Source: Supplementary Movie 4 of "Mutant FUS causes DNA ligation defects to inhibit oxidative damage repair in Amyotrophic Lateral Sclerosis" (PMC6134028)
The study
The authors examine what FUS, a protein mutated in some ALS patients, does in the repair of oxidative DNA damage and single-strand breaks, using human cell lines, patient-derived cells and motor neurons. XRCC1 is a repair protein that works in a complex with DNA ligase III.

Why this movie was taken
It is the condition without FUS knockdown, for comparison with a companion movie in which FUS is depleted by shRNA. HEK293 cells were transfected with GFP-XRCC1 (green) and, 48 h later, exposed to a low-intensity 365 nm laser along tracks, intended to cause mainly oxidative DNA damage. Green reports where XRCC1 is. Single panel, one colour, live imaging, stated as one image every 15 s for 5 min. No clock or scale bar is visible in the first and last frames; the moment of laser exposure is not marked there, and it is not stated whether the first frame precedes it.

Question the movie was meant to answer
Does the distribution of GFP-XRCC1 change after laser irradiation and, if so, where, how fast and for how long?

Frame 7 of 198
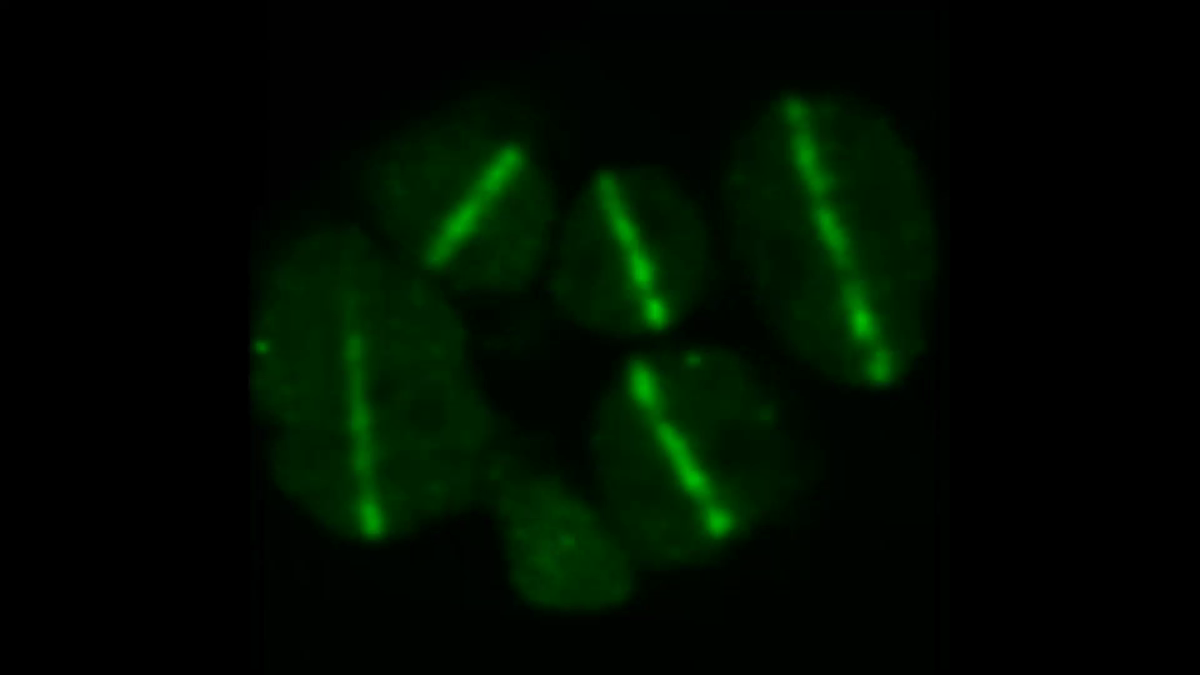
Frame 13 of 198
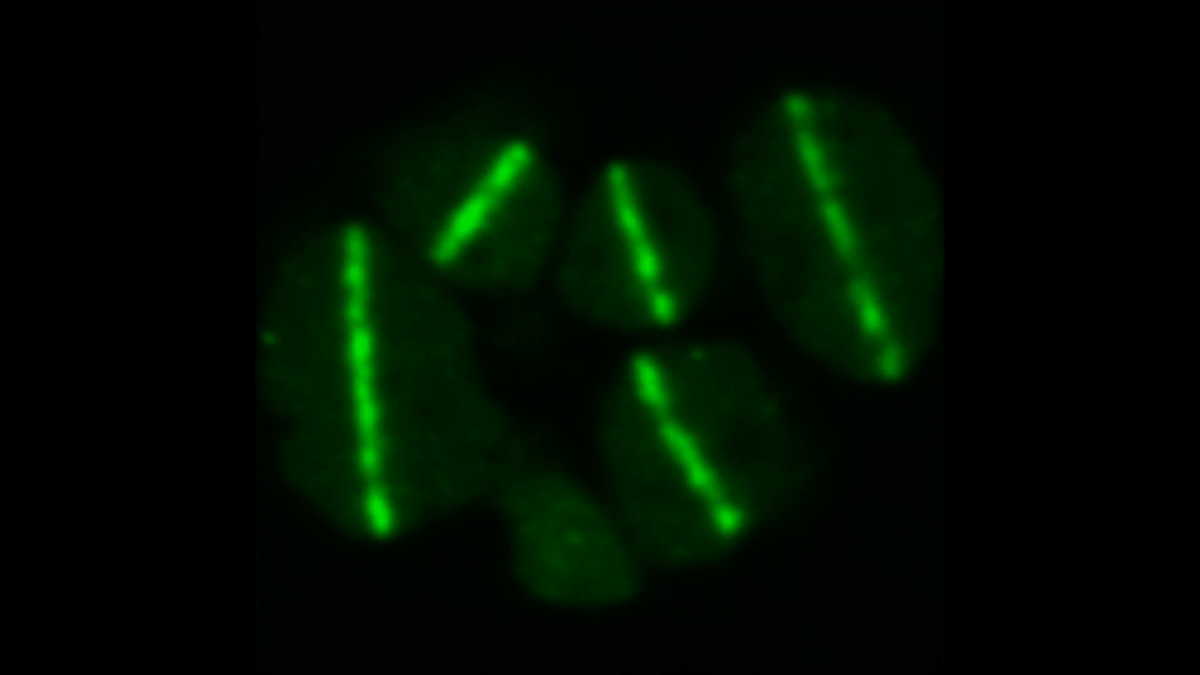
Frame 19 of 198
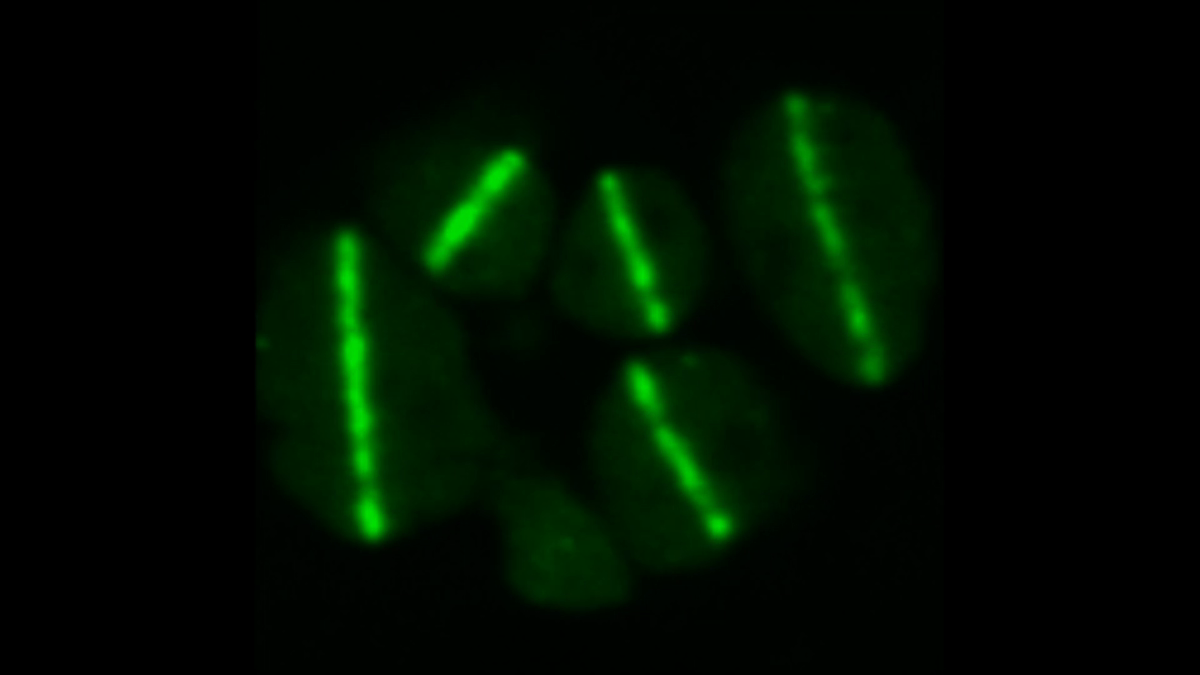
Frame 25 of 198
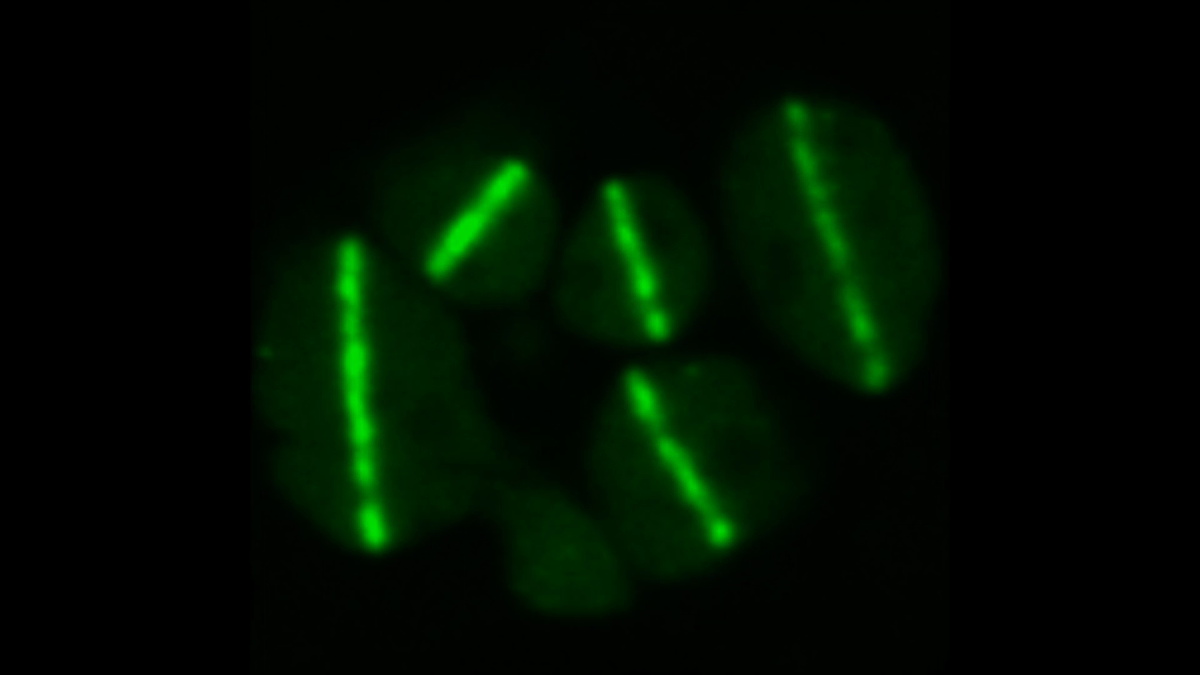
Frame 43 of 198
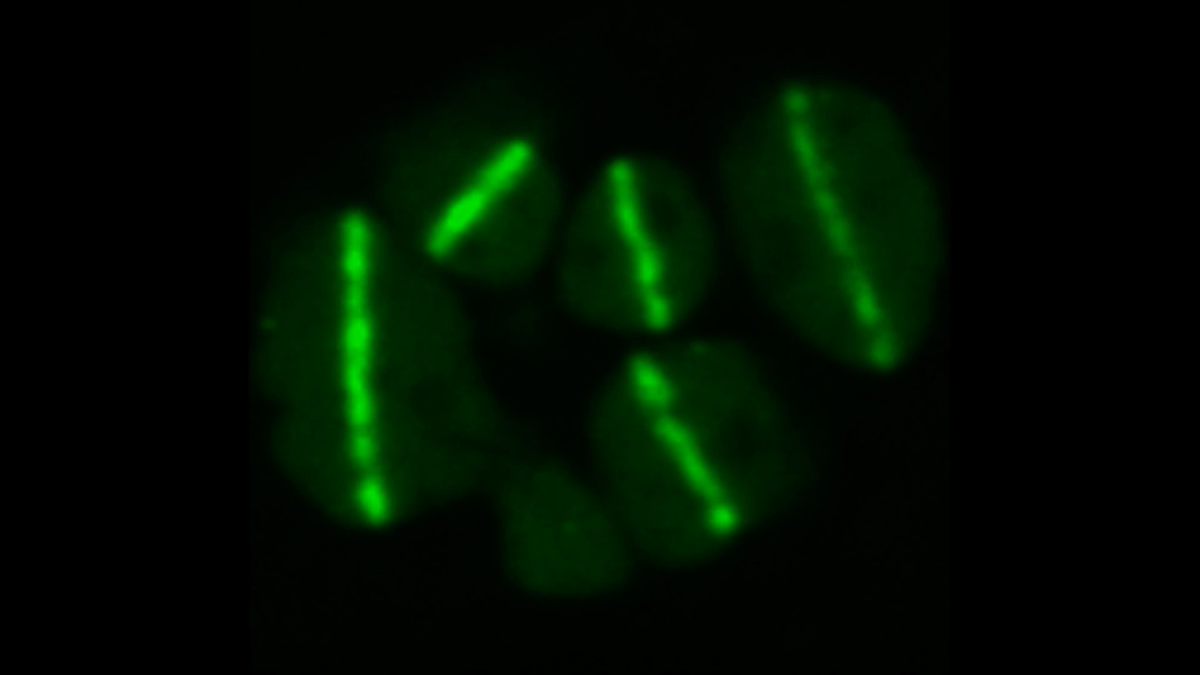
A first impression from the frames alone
An undamaged nuclear lobe loses XRCC1 just as the joined nucleus loads its track. Seen: the small nucleus gets no stripe and keeps most of its diffuse XRCC1 at frame 7. It then dims by about a tenth at frames 13 and 19, less at 25, and levels off near the brightness of the large left nucleus. The loss starts when that nucleus's stripe fills, and the end near the neck becomes dimmer than the far end. Known: XRCC1 is mobile in the nucleus. Inference: the two bodies share nucleoplasm (a lobe or nuclear bridge), so a damage track in one acts as a sink for repair protein in the other. This would make the neck a slow diffusion bottleneck and leave the undamaged lobe short of XRCC1. Bleaching, a tilt or a coincidental focus change remain possible. The early plateau argues against bleaching.

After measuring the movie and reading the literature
Unhit nuclear lobe loses XRCC1 beside damaged nucleus
In one cell of one movie, a small nuclear body that received no laser stripe lost about a quarter of its diffuse XRCC1 repair protein over roughly five images, just as the large nucleus it appears joined to filled its damage track, which suggests but does not prove that the two share one nuclear interior.

This rests on one body in one movie, and the tests that would settle it (bleaching across the neck, an envelope stain, a z-stack, an unhit separate nucleus in the field) cannot be run here. Model fits that might have named the left nucleus as its partner did not: traces from all five irradiated nuclei drive the model about equally well, the left one worst, and a simple exchange model prefers another nucleus.

XRCC1 leaves the nucleoplasm and gathers on a laser stripe. Five nuclei were struck. A sixth, smaller body, joined by a faint neck to the large left nucleus, got no stripe.

What is seen is firm. The small body's diffuse signal is 41 in the first two source images, then 36, 33, 31.5, 31, and about 30 to the end: a 27% loss, larger than the first reader's tenth. The 198 frames are 33 images each held six times. Area is steady and integrated signal falls too, though the edge softens slightly as the loss begins. Bleaching fits poorly, and other nuclei brighten meanwhile over a fixed background.

At frame 7 the five struck nuclei are down to 0.56-0.74 of their start and the small body is unchanged; the left track is only 34% filled. By the next image it is 88% filled and the small body has begun to fall. The neck changes after the left nucleus and before the small body. The late drift follows the left nucleus, as it does one unconnected nucleus.

What is inferred is a shared interior. Free diffusion through the measured outline gives the observed rate at about 0.9-2 um2/s, depending on the frame interval, near the value in a published stripe model. The proposed slow bottleneck is therefore unnecessary, although the model puts the neck higher than measured. The dimmer near-neck end was already there before the loss. A dark groove crosses the neck, and all struck nuclei end at a similar free fraction, so continuity stays unproven. I put it at 0.65.

No other movie has such a body. The paper does not discuss it; Fig. 8a shows it unmarked and Fig. 8b plots tracks only, and the supplements do not describe it in the passages found. That XRCC1 is one fast-exchanging pool and that damage lowers the free pool elsewhere in the nucleus is known. What is left as new is one possible example of this across a nuclear neck.

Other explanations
- Separate nucleus in the same or a neighbouring cell, losing XRCC1 by another route (pores and cytoplasm): about 0.13. Expected to be slow for a protein near 100 kDa (established knowledge), but the fits do not exclude it.
- Focus change or tilt: about 0.09. Area is steady and the body never recovers, but the edge softens slightly at image 2, the very image where the loss begins, and there is no z-stack.
- Its own unseen or out-of-plane damage: about 0.07. No stripe or new focus; its existing foci fade, which fits a local or a distant sink.
- Imaging photobleaching: about 0.04. No or little loss over images 0-1, early plateau, pure decay SSE 98 vs 4.9. Two movie 5 nuclei without tracks at image 1 lose about 0-5%. The corner-nucleus controls are too noisy to help, and movie 3's falls about 20% from its image-1 peak by image 9, so a fall in an unhit nucleus is not unique; that signal is GFP-FUS in a cropped, moving nucleus.
- Gain or display change: about 0.02. Background fixed at 3; the left, LR, C and RT nucleoplasm rises while the small body falls.

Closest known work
Nearest: PMC2039748 (opened). GFP-XRCC1 turns over fast at laser sites; bleaching half of a nucleus drains unbound XRCC1 from the other half within 10-15 s. Same: one mobile pool linking distant nuclear regions on this time scale. Differs: ordinary single nuclei, bleaching as the sink, no neck.
PMC13182976 (opened): the free nuclear XRCC1 pool falls as repair foci form and falls more with each new group of breaks. Same: damage depletes an undamaged region. Differs: within one nucleus.
PMC9683346 (opened): recruitment to a stripe modelled as free diffusion inside the nuclear outline, about 2 um2/s in the example nucleus. Differs: no lobes or bridges in the passages read.
PMC3206950 (opened): nuclear buds joined to the nucleus by a chromatin stalk. Same: the shape. Differs: no protein exchange or damage test in the passages read.
PMC12528419 (abstract only): daughter nuclei joined by chromatin bridges.
Left as new: possible depletion of an unhit lobe across a nuclear neck by damage in its partner, seen once.

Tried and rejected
- Near-to-far gradient inside the small body: inconsistent between two measures.
- Swapped-driver control: the diffusion model fits with all five nuclei's traces, and the left nucleus is the poorest. It shows the rate is plausible, not who the partner is.
- Two-compartment exchange: left nucleus worse than a plain exponential and than UL.
- Neck level in the model: overpredicted at images 2-5.
- Mass balance: in-plane total rises after image 1 in tracked nuclei with or without a lobe, so uninformative.
- Equal final fraction as proof of connection: rejected.
- Corner nuclei of movies 1-3 as bleaching controls: too cropped and jittery.
- One simulation run returned no output and was repeated with a faster solver.

